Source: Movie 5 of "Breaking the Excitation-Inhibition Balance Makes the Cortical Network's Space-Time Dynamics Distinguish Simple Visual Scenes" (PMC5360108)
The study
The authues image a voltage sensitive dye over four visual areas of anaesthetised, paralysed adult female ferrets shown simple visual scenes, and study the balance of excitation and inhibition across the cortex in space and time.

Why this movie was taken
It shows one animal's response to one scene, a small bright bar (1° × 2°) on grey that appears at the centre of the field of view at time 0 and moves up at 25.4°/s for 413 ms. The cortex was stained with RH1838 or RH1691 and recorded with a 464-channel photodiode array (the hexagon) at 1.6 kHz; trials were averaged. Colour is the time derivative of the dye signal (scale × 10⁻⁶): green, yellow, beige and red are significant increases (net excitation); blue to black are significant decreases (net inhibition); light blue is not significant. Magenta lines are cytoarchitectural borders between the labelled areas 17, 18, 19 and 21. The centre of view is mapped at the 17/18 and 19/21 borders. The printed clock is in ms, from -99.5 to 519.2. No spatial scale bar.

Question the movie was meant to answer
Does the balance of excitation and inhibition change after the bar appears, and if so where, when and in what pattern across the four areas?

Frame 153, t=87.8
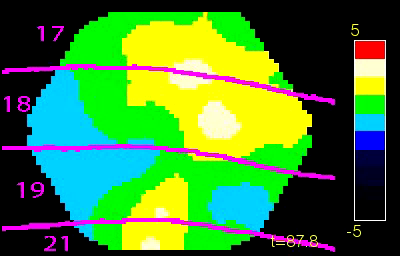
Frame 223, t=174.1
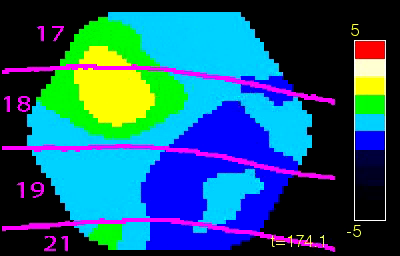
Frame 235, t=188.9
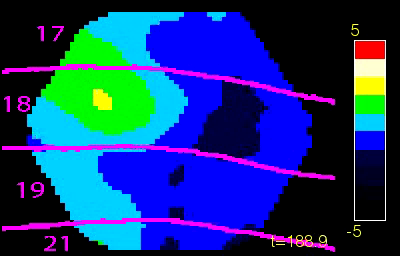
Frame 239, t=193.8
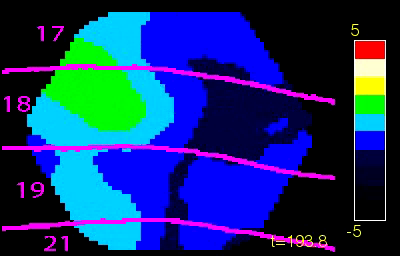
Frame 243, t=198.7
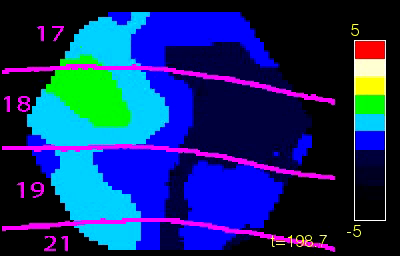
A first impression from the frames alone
One mid-18 site leads the excitation and then seeds successive steps of the inhibition. Seen: the first spot to reach the second excitation step (58.2 ms) lies in mid-18, and by 87.8 ms it is its own fast-rising core. Near the same place a tiny isolated patch of net inhibition appears at 166.7 ms. The first steep fall (181.5 ms), the next steeper core (201.2 ms) and the steepest core (233.3 ms) also begin there. The notes stress that inhibition does not start where excitation was strongest, which holds for the 17/18 maximum, but they do not link these cores to the second early focus. Known: centre of view maps to 17/18 and 19/21, so a mid-18 lead is not predicted. Inference: a local node with strong drive, recurrence and inhibition could set the collapse within 18, which weakens a simple feedback wave from 19/21. Higher staining or gain at that site would also make it cross each threshold first, in both directions.

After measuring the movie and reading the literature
Early mid-area-18 hotspot does not start the inhibition
In one recording from one ferret, a spot about 0.7 mm inside visual area 18 rises slightly earlier than the expected map site and later falls most steeply, but the switch to falling comes 5–10 ms earlier in neighbouring area 19, so the spot looks like a strongly driven place rather than the trigger of the collapse.

First the limits. Unthresholded signal, resting fluorescence and trial errors are not available, so gain at the site cannot be tested directly. The rise lead is seen in 2 of 2 centre-start movies, probably from one animal, and not in the one other animal plotted for this scene (Fig. 8). Mid-18 is first to switch to inhibition in 0 of 2.

When a small bar appears at the centre of view, the paper's account is that excitation begins at the two places mapping the centre, the 17/18 and 19/21 borders, spreads, and is replaced by net inhibition. The first reader noticed one spot inside area 18 that seemed to lead both halves.

The spot is real. Within area 18 the leading blobs for two excitatory and three inhibitory steps fall within about 0.2 mm of each other. But excitation becomes significant in the same frame at the 17/18 border and mid-18; mid-18 then leads by 5 ms, and the top step comes only at the 17/18 border.

Threshold order confuses amplitude with timing, so I rebuilt each pixel's course and compared gain-insensitive times. Mid-18 reaches half its own peak at 60 ms, against 63 ms at the earliest 17/18 site. After a 40 ms Gaussian filter that is slender. It is firmer for the downward bar, 49 against about 71 ms, and absent at onset for a bar starting above. The ratio of mid-18 to 17/18 excitation doubles between the two scenes; if they are one animal, uneven staining alone cannot explain it.

The fall is different. In Movie 5 excitation crosses zero in area 19 (150 ms), at the 18/19 border (154), in mid-18 (159.5), then at 17/18 (167–180). The 'isolated patch' at 166.7 ms meets a tongue from area 19 in the next kept frame. In Movie 4 area 19 and mid-18 tie, so a local origin stays open there. Depth follows earlier excitation (r = -0.86 and -0.92), as the authors show. That largely explains the repeated cores, but not wholly: in Movie 5 the 17/18 maximum was excited more yet fell slightly less. The order in Movie 5 also fits feedback from 19/21, though the paper finds no average inhibitory delay.

Figure 3 already plots the second spot without comment in the text read. Borders are averages across animals, and the one spike site nearby was silent in frames viewed. Direct input to area 18 is plausible but untested. What remains is modest: an uncommented early focus in area 18, in probably one animal, not shown to trigger inhibition.

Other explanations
1. High staining or optical gain at mid-18: predicts leads in both directions in all scenes and a fixed ratio to other sites. Against: peak ratio to the 17/18 maximum is 0.83 in Movie 5 and 1.7 in Movie 4, and no onset lead in Movie 6, if one animal and session. For: minima are deep there in both movies, and deeper than excitation alone predicts in Movie 5. Direct gain test could not be run. Sole cause 10%; contributor 40%.
2. The reader's local node that sets off the collapse in area 18. Against: area 19 and the 18/19 border switch 5–10 ms earlier in Movie 5; the 166.7 ms patch merges at once with the area-19 tongue. For: steepest fall is there in both movies, it ties with 19 in Movie 4, and goes negative before 17/18 late in Movie 7. 15%.
3. A simple feedback wave of inhibition from 19/21: order of zero crossing in Movie 5 fits (150, 154, 159.5, 167–179.5 ms); Movie 4 shows almost no delay to mid-18, and the paper's NINH delay between 17/18 and 19/21 is -4.30 ± 9.92 ms, not different from 0. 25% as contributor; not exclusive.
4. Misplaced border, so that the spot is this animal's central representation: 25% as contributor. The spot lies about 0.7 mm from the drawn border and a separate 17/18 focus exists, which weakens this.
5. Threshold display or compression artefact: rejected; blobs are large and persistent and Fig. 3 shows them.

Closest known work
Nearest: PMC5360108 (source, opened): same data; plots the mid-18 spot without comment and reports inhibition proportional to excitation with about 125 ms delay. Left as new: only the explicit timing of that spot. PMC3691547 (passages opened): same lab and, per the source Methods, the same animals; describes foci at 17/18 then 19/21, a 19/21-to-17/18 wave at 115–160 ms and later falls of dV/dt; the passages read do not mention an early separate focus in 18. PMC3405032 (passages opened): cat LFP waves run from area 18 to 17 with contrast-reversing gratings, and it notes area 18's dominant Y input; differs in species, stimulus and measure, and its small-stimulus latency maps showed no such gradient, which speaks against a general latency lead of 18. PMC7574738 (passages opened): ferret area 18 has LGN input, and its map beyond 20° can form islands and bridges, so multiple foci are plausible, though at larger eccentricity than this bar. PMC4987378 (passages opened): penetrations concentrate along the 17/18 border. PMC2441438: seen in search only.

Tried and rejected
Rejected: one-frame or compression flicker (blobs grow monotonically); fixed gain as sole cause (conditional on one animal and session); mid-18 as first site of inhibition in Movie 5. First reconstruction failed on an array index and was rerun. Peak heights between thresholds are interpolated, so small amplitude differences are uncertain. Pre-stimulus control not testable: non-significant values are masked; the same 0.4% non-zero pixels before time 0 in four movies are a static drawing or mask artefact. Movie 6 goes black above the scale in the lower left, giving false 'inhibition' classes near (111,232), ignored. Animal identity across Movies 4–7 is not stated; a shared weak patch in right area 19 in Movies 4 and 5 suggests but does not prove one animal.

